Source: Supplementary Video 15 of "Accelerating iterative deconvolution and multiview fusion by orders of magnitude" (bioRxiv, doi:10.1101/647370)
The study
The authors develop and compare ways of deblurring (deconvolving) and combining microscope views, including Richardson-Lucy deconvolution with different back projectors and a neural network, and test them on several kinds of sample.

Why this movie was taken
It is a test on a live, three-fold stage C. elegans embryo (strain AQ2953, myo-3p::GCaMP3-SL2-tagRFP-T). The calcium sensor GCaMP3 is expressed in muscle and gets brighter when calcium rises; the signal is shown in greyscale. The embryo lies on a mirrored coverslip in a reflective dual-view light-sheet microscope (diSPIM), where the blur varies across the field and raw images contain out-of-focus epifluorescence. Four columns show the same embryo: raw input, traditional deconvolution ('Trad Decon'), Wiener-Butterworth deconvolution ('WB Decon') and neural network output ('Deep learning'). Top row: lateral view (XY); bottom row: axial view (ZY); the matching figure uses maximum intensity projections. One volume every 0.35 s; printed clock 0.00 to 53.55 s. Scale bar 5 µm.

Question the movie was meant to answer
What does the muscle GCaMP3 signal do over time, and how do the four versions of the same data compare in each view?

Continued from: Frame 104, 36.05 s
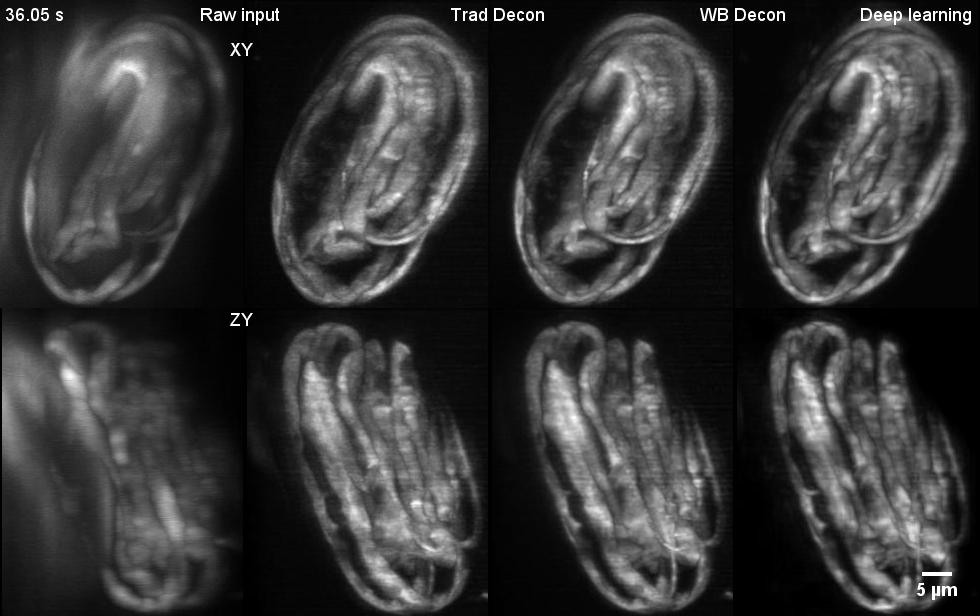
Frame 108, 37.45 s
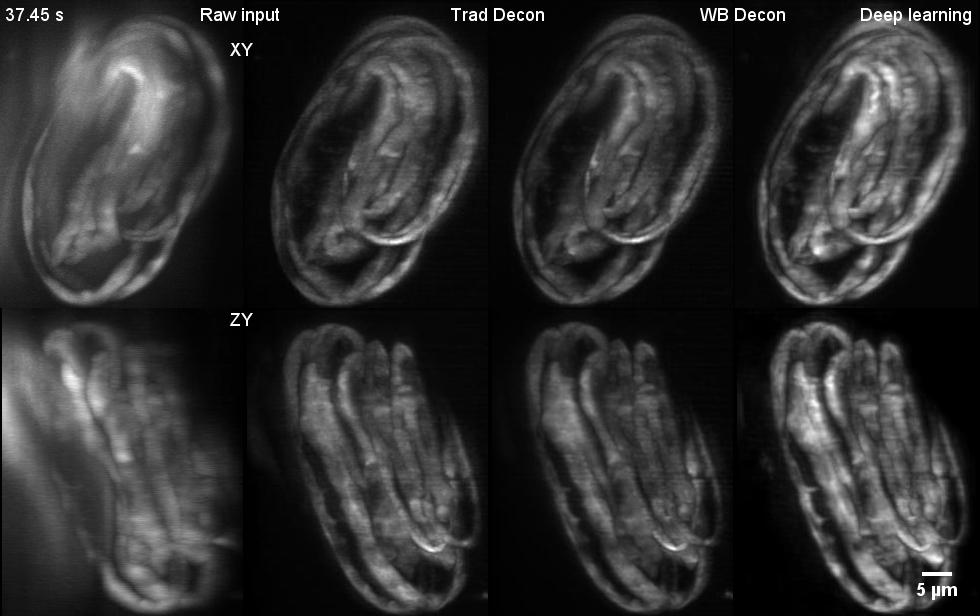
The embryo relaxes one peripheral muscle group and re-excites another near the far end, while its folds mostly hold position. GCaMP3 in the peripheral strip opposite the inner loop peaks at about 36.4 s and falls mostly by 37.1–37.45 s. A raw axial patch at the same level along the egg fades with it, so both views probably show the same muscle clearing calcium. On the other side of the far end, the flank brightens slightly at 37.10 s in all four versions. The thin arc crossing beside the loop, briefly active around 27.65 s, is faintly raised at 36.05 s and then brightens strongly from 37.10 s in both views, suggesting another transient in the same cells, though a small roll could sharpen so thin a band.

At the turn, the curled tip of the hooked strip dims while the curved strip next to it strengthens from about 36.75 s, clearest in the raw axial view by 37.45 s. Activity is probably passing to neighbouring muscle.

Both deconvolutions darken overall while deep learning brightens; these opposite trends point to rescaling rather than a body-wide calcium change.

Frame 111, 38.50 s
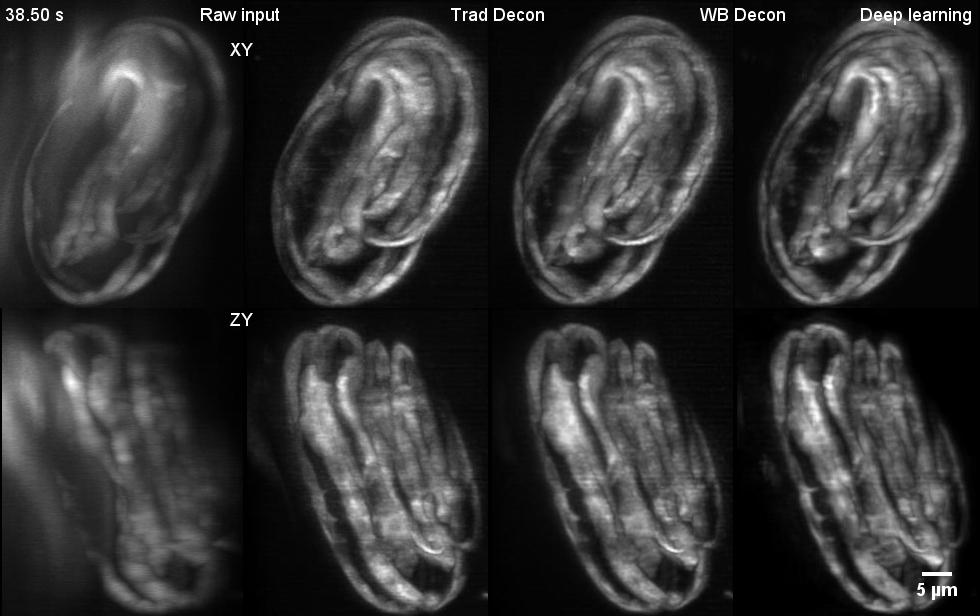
The embryo keeps its posture while the thin muscle arc beside the loop starts to relax, so its second activation also looks brief. GCaMP3 fades first along the arc's continuation up the edge of the inner fold, where a fine line of bright specks is mostly lost by 38.15 s. The main arc dims more slowly and is still visible at 38.50 s, but weaker in the raw and deep-learning lateral views; its thin outer curve in the axial view fades too. Calcium is probably being cleared unevenly along this strip, although a slight roll could also hide such a narrow line.

At the turn, the curved strip stays bright in the raw axial view, so its muscles probably remain active, while the patch farther along that fold fades.

Both deconvolutions now brighten broadly as the raw and deep-learning views darken, reversing part of the previous swing. This again suggests rescaling, not body-wide muscle activation.

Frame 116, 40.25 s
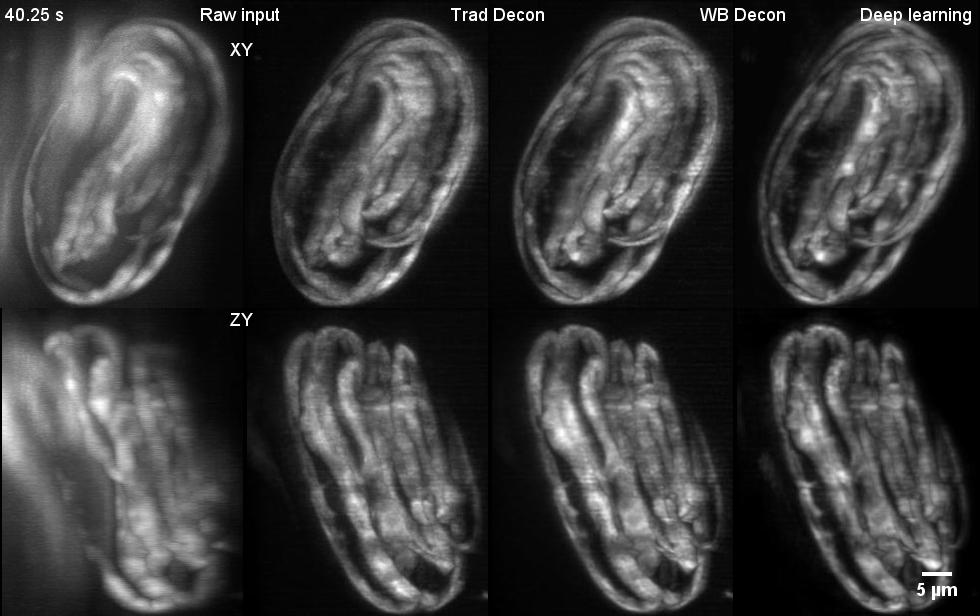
The embryo hands activity at the turn from one muscle strip to its neighbour while the folds barely move. In the raw axial view, the GCaMP3 spot on the strip that had stayed bright peaks around 38.85 s and fades from 39.20 s. The adjacent fold brightens over the same second into an elongated patch, overtakes it by 39.55–39.90 s, then starts to dim. In the lateral view, the signal spreads from the concave hook onto the outer part of the turn. One muscle group is probably clearing calcium as the next is excited. Such a close exchange with little reshaping favours successive activation over rolling.

The thin arc beside the loop keeps fading in the restored views and is back to its resting level by about 39.2 s, so its second activation lasted about two seconds from its main rise, longer than its first.

The restorations confirm the second strip's rise, and the broad strip on the first fold dims most in traditional deconvolution. The general brightening of the raw views is probably rescaling as the first spot fades.

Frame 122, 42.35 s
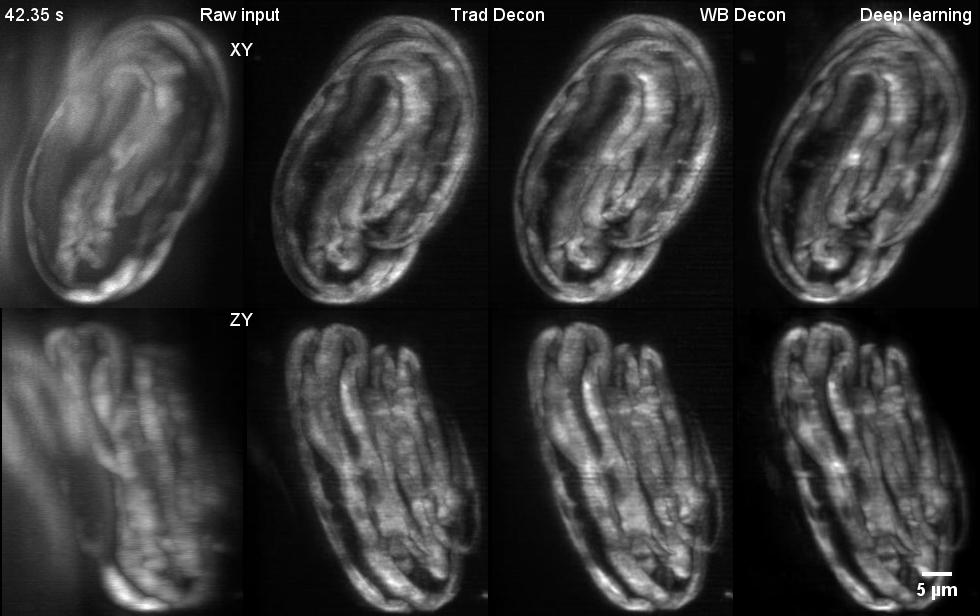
The embryo winds down activity at the turn as a third strip activates briefly and muscles rounding the far end become active. In the raw axial view, GCaMP3 rises in a strip beyond the second fold by 40.60 s, while the earlier spot fades. The second fold's patch and this new strip stay bright together until about 41.65 s, then both dim by 42.35 s. Activity thus overlaps between neighbouring muscle groups, so the exchange I described is not a strict one-at-a-time handover.

The peripheral band around the far end brightens from 40.60 s, in the raw views by about a fifth relative to the rest of the body and more weakly in deep learning, so its muscles are probably being excited. A short stretch of the opposite flank, up toward the turn, also lights from 40.60 s and fades by 42.35 s. The adjacent far-end tip starts moving at 40.60 s in small steps of about 0.3 µm, and the restorations show a clearer small hook there, consistent with local contraction or a slight roll.

The restorations agree that the broad strip on the first fold dims while the neighbouring narrow strip gains contrast. Deep learning emphasises a focus midway along the inner fold, which is weaker in the other versions, so its strength is uncertain.

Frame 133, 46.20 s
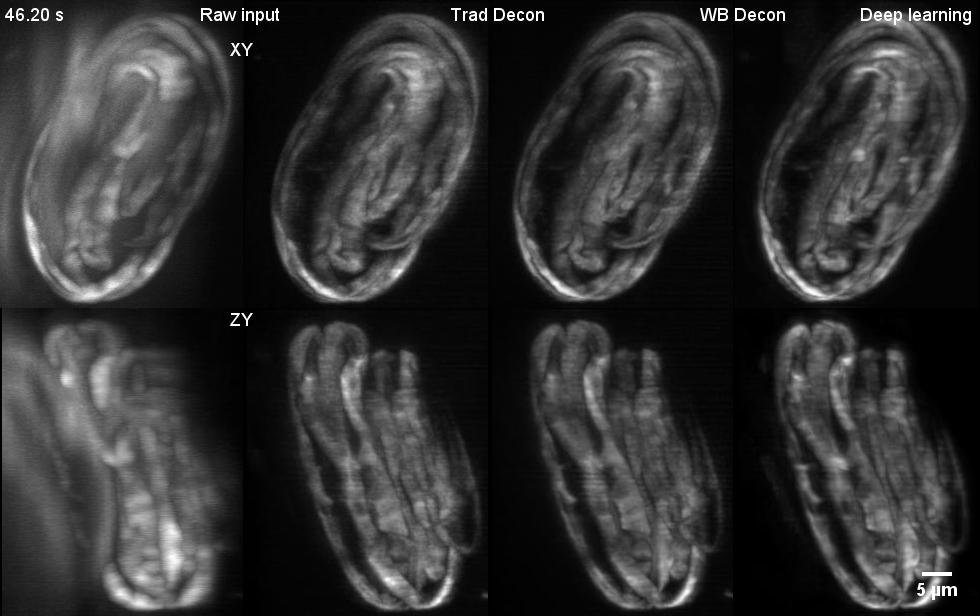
The embryo passes activity around its far end and re-excites the turn, so the winding down I described there was only a pause. In the peripheral band, GCaMP3 is at first concentrated on one flank, then spreads along the opposite flank from about 44.10 s as the original stretch dims. A raw axial streak grows at the same level along the egg, probably the same muscle. This flank overlaps the stretch that burst at 29–36.5 s but the activity now reaches farther around the tip, so some of these cells are probably firing again with neighbours added. The outer contour barely moves until about 45.85 s, so excitation fits better than bunching, though a slight roll could contribute to the axial streak.

At the turn, two neighbouring strips brighten by 43.75 s. One remains a compact spot; the other becomes an elongated patch that peaks around 45.50 s, while a concave arc sharpens in the lateral view. Overlapping activity again suggests co-excited neighbours.

The thin arc beside the loop brightens around 44.10 s and fades by about 45.5 s, apparently its third transient. The far-end hook dims and opens slightly, consistent with relaxation. All three restorations resolve the new flank signal, but the turn's compact spot is most conspicuous in the raw axial view.

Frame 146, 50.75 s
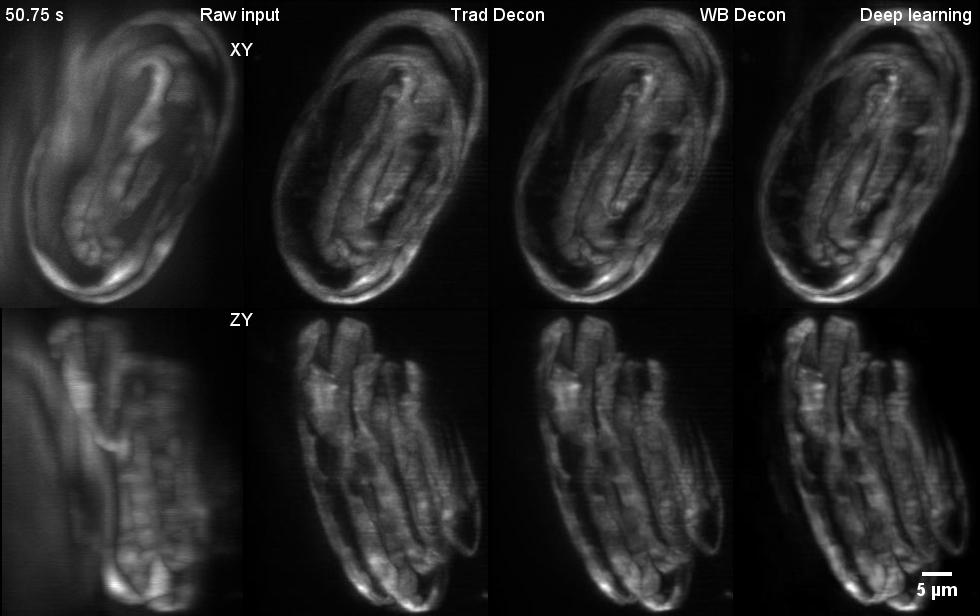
The embryo re-poses and shifts activity at the turn back to the first fold, so calcium and movement are harder to separate here. Movement is fastest from about 46 to 48.3 s, when all parts of the body shift together by roughly a quarter of a micrometre per volume, more sustained than anything since the opening roll. In the axial view, GCaMP3 in the second fold's elongated patch stays bright until about 48.6 s, then fades steadily. The first fold's compact spot is already dimming when a new, larger patch rises from 48.30 s just along the same fold and persists to 50.75 s. Neighbouring muscle cells are probably being excited as the earlier group clears calcium.

The turn also reshapes: its broad lateral arc gives way to a narrow strip down the inner fold, and a dark gap opens beside the outer body wall by 50.75 s. A roll or slide of this segment probably contributes.

At the far end, the small hook breaks up into a cluster of short bands by about 48 s, while the long axial streak fades to a compact patch at the tip. Relaxation and rotation could both explain this. The flank first active in the peripheral band brightens again by 50.4 s, and muscles rounding the end stay bright.

All restorations resolve the first-fold patch, and the raw axial view supports it.

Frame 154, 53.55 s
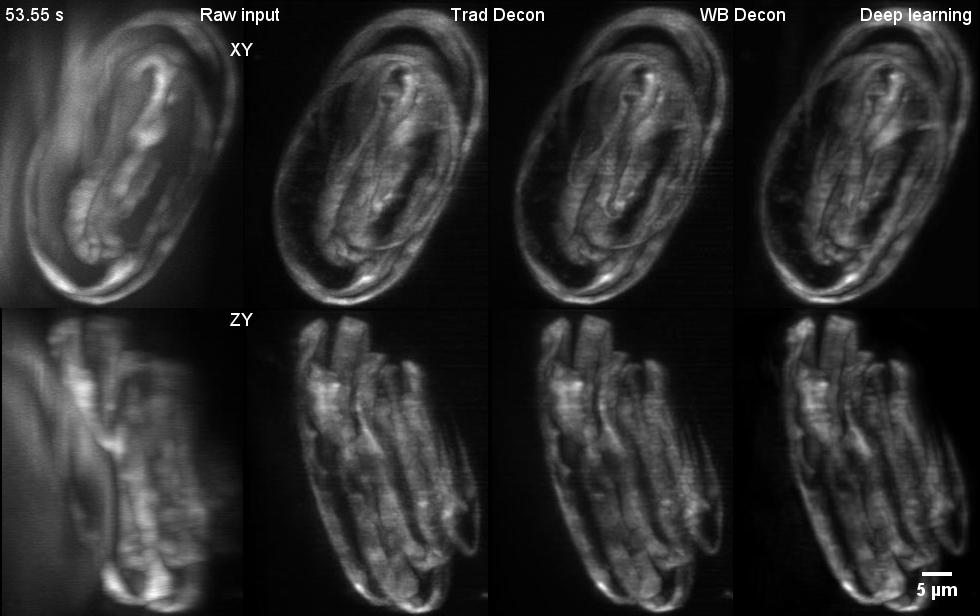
The embryo ends the movie with activity still concentrated on the first fold and spreading locally from it, while the far-end flank relaxes. GCaMP3 stays high in the first-fold patch, and from about 52.15 s a short stretch of the neighbouring strip brightens just farther from the turn. The lateral view shows a compact patch midway along the inner fold, so these muscle cells are probably being recruited next. The dark gap beside the outer body wall also lengthens, so continued rolling may add to the brightening.

At the far end, a bright stretch of the flank peaks near 51.1 s and fades mostly by 52.15 s without an obvious contour change, which favours calcium clearance; muscles rounding the tip remain active, dimming only in the last second.

A thin arc near the loop is visible by 51.45 s and persists, perhaps the earlier arc re-excited or rolled into view. Both deconvolutions resolve it, but deep learning barely shows it. All versions support the new inner-fold patch, which the raw axial view blurs into a junction between strips.

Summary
In this three-fold embryo, excitation lets calcium into muscle cells arranged in four strips along the body; calcium drives contraction, and GCaMP3 reports it. The embryo rolled one end within the first second or so, then largely held its folds while activity moved between muscle groups. GCaMP3 was prominent on the concave side of the turn (about 1–4 s), on its convex side (6.3 s) and on the concave side again (8–11 s), although rolling contributed. On the inner fold, a hook-shaped loop and then an arm beside it were active at about 5–9.5 s. Activity later built at a compact focus near the turn (from 12 s), spread into an arch (15–18 s) and reached the same loop and arm again (19–26 s). Meanwhile one outer flank fired a train of short pulses (11.9–17.15 s). Small groups near the turn then alternated or overlapped (30–46 s), the opposite flank fired in bursts (29–36.5 s, again at 44–46 s), and muscles rounding the far end became active from about 40 s. A larger re-posing, fastest at 46–48 s, mixed movement with activity. Activity was thus local, shifting and repeated, lasting roughly one to several seconds per site.

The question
Partly. GCaMP3 rises and falls locally, often without matching shape change, as in the compact focus at 10.85 s and the loop at 26.60 s. These are probably calcium changes. Nearly every frame of each version appears scaled to its own brightest point, so absolute brightness cannot be compared over time; a bright loop, for example, hid a rise at the turn at 20–21 s in the restorations. Overlap in projections and rolling add uncertainty, especially at 0–1 s and 46–53.55 s. The image comparison is clearer. Raw lateral views show many active sites through haze; raw axial views merge strips on the deeper side. All three restorations separate those strips (0.00, 26.60, 53.55 s) and mostly agree on active sites. They differ in relative brightness: deep learning shows the pulsing flank more weakly, gives a mid-fold focus extra contrast near 41 s and barely shows the late thin arc. Without ground truth, this movie cannot rank their accuracy.

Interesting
First, activity crossed the inner fold over seconds (12–19 s), and the loop led its arm by about two to three seconds in both episodes. Muscle cells may be recruited in a fixed order by motor input or by electrical coupling, which joins body-wall muscles in *C. elegans* (PMC3793928). I am moderately confident of the order, not its cause. Late embryos that cannot release transmitter normally still make small movements, attributed to spontaneous muscle contraction (PMC9448323), so muscle could also start the activity itself. Computational untwisting with cell tracking, plus ratioing to the co-expressed tagRFP-T, would remove movement effects; synaptic-release and innexin mutants would separate the causes.

Second, one flank pulsed about every 1.1–1.7 s (11.9–17.15 s) in all four versions, on a climbing base, while the folds moved only in small jolts. Pulses may arrive faster than calcium clears, and muscle might contract nearly isometrically inside the shell or be balanced by opposing strips. Confidence in the pulses is good, in the mechanism low. Tracked muscle length against calcium ratio, in normal and myosin-defective embryos, would test this.

Third, the thin arc beside the loop brightened around 27.65, 37.45 and 44.10 s. The same cells may be re-excited repeatedly, but three events do not establish a rhythm, and a roll could reveal so thin a band. Confidence is low. Longer ratiometric recordings of identified cells, with and without synaptic transmission, would test it.

